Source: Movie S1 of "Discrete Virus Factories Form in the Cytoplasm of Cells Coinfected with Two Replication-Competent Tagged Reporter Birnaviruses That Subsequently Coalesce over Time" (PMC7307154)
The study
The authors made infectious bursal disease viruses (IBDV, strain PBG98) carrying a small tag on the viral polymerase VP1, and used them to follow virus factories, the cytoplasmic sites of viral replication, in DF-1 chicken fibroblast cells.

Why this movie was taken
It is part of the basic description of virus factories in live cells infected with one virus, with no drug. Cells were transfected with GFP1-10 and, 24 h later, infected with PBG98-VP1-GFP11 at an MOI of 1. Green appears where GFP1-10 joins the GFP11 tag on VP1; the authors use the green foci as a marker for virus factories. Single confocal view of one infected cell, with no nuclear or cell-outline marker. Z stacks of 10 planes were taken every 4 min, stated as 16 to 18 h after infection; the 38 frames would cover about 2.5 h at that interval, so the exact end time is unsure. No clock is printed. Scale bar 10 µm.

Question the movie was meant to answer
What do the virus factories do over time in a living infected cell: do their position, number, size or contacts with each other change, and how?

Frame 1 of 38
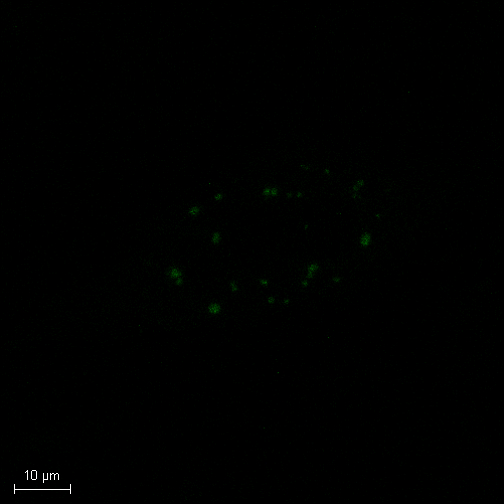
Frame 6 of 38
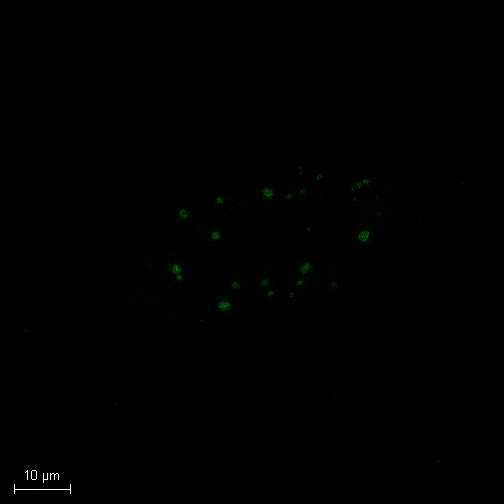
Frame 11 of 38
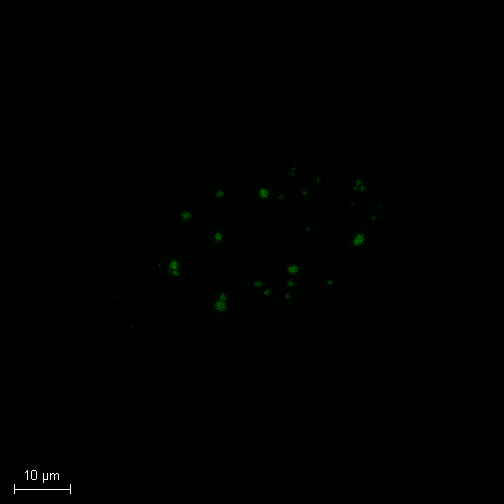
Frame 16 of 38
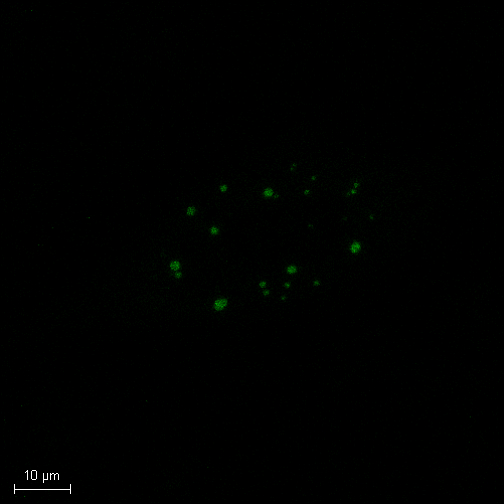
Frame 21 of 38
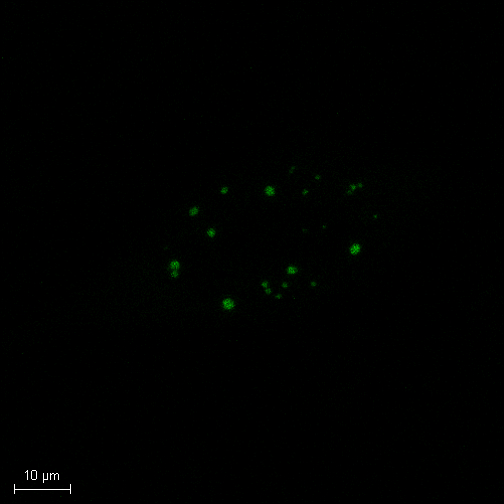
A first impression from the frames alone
Very slow shape relaxation for a condensate reported elsewhere to exchange polymerase quickly. Seen: products about 2 µm wide need roughly 12-20 min to round up, whereas the small products need about 4-8 min. Relaxation therefore takes minutes per micrometre and is slower for larger bodies, as expected for viscous coalescence. Established knowledge: many simple protein condensates relax in seconds at this size, and the notes cite rapid photobleaching recovery for these factories. Inference: VP1 may be a mobile client inside a slower scaffold, such as VP3 with double-stranded RNA, or surface tension may be very low. Fast recovery of VP1 would then not report how the whole factory flows.

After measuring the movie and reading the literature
Merged virus factories take minutes to round up
In one infected cell, two of two clear mergers of large birnavirus factories stayed visibly elongated for minutes before becoming round, whereas published bleaching tests show the viral polymerase moving inside such factories within seconds to minutes.

Two limits come first. The mechanism cannot be tested here, because it needs fast three-dimensional imaging and bleaching of several components in the same factory. Repetition was looked for and not found: none of 3 other movies held a clean merger.

In the one cell filmed, 2 of 2 clear large mergers rounded slowly. The pair above the nucleus falls in aspect ratio from 1.81 to 1.12 over frames 1-7; the lower-left product from 1.81 to 1.11 over frames 12-19. Fits give 11.3 min (7.9-16.0) and 18.9 min (13.0-25.8), while settled bodies sit at 1.10, with 95% below 1.29. After the neck is lost, elongation exceeds that range for only about 8-12 min, and the lower-left fit includes docking. A third body shortened but stopped near 1.2. Foci are unsaturated, and Fig. 5A supports a 4 min clock.

The size claim fails as stated. Two small pairs round 4-12 min after losing their neck, but first dock for about 20 and 32 min. From docking to round they are not quicker than the lower-left event. A large-small pair stays adjacent for all 38 frames without merging. Depth separation or a contact barrier could explain this; a single view cannot tell.

The late untreated cell, S2, holds elongated and branched bodies, compatible with slow rounding but partly saturated.

The source paper counts fusions and shows three in Fig. 5A, without timing their relaxation; its supplement has only legends. The panel labelled 17:48 shows as fused a pair that is still double in the matching frame.

The nearest work, PMC8941928, found VP1 recovering to 87% in 146 s; transfected puncta gave 3.5 s. This is no contradiction, since bleaching follows tracer movement while rounding depends on viscosity and interfacial tension. Nucleoli round over hours, limited by their surroundings, and pure droplets show one property cannot be read from another. The caution is therefore sound but known. The slow VP3 scaffold model is weakened by a 0.91 mobile fraction for VP3 with segment B, though eGFP-VP3 alone recovered only to 46%; I found no RNA mobility measurement. Cytoskeletal pulling remains a serious rival, because fusion becomes transient under nocodazole.

I commit, at about 55%, to slow whole-body relaxation with an unknown share of outside resistance. What remains new is a rounding time from two mergers in one cell.

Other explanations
Rivals may coexist, so probabilities do not sum to one.
1) Depth overlap or delayed true contact, then rapid rounding (about 0.25). FOR: flattened view of 10 planes; a pair adjacent 2.5 h without merging; small pairs docked 20-32 min; lower-left is clearly above baseline after neck loss in only 2 frames. AGAINST: the top pair shortens steadily over frames 2-7 with little or no neck, and both large events end round. 3D was not available to test it.
2) External pulling or confinement (about 0.35). FOR: paper reports only transient fusion under nocodazole and cytoskeleton overlap at foci edges; edge bodies in S2 elongated; right-hand body at AR 1.2-1.3 for many frames without a visible merger. AGAINST: no direct evidence; no cytoskeletal marker in the movie.
3) Gel-like ageing (about 0.15 at 16-18 h). FOR: S2 shapes; late rotavirus factories lose fluidity. AGAINST: both large mergers end round; rapid FRAP and hexanediol dissolution at 16 hpi.
4) Segmentation noise or 4 min sampling: below 0.05 as the whole cause for large products (two thresholds agree, settled bodies AR 1.10), but it does limit small pairs and the tails.

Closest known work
NEAREST, opened: PMC8941928. Same virus and cells; VP1 FRAP over 146 s at 16 hpi, hexanediol-sensitive, called liquid-like; eGFP-VP3 alone recovers to 46%. Left as new: a rounding time for merged factories, from two events.
PMC12893007 (opened): transfected puncta; VP1-mNG mobile fraction 0.70, half-time 3.5 s; VP3-mNG 0.91 with segment B, 0.465 with VP1 alone; fusion stamped in seconds but qualitative (figure not seen). If those fusions round in seconds, they would count against slow relaxation; this was not checked.
PMC6879204 (opened): human nucleoli take hours to round, set by surrounding viscosity; kinetics said to be the same for different sizes. Physical precedent, other organelle.
PMC8514506 (opened): pure droplets; FRAP, viscosity and fusion measured; fusion 0.03-1.8 s at 3 µm radius, proportional to radius, departing from the simple viscous prediction.
PMC8561643 (opened): rotavirus factories fuse and relax to spheres; FRAP and sphericity fall late.
PMC10218678 (opened): review, VP3 as scaffold and others as clients.
PMC7307154 (opened): source.

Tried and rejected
Size scaling: not established; docking-to-round time is as long in small pairs, the post-neck phase rests on 2 versus 2 events near the resolution limit, and tau intervals of the two large events overlap. Two-Gaussian fits were used only while two peaks existed; later the minor component fitted noise. Low-threshold segmentation failed on the right body at frames 36-38 because a neighbour touched it (AR 1.46-1.58; 1.06-1.16 at the higher threshold). Whole-movie AR mixes touching and single bodies, also in the main movie, so S2-S4 are qualitative; S2 and S4 partly saturate. No viscosity or surface tension was calculated because tau cannot separate them.

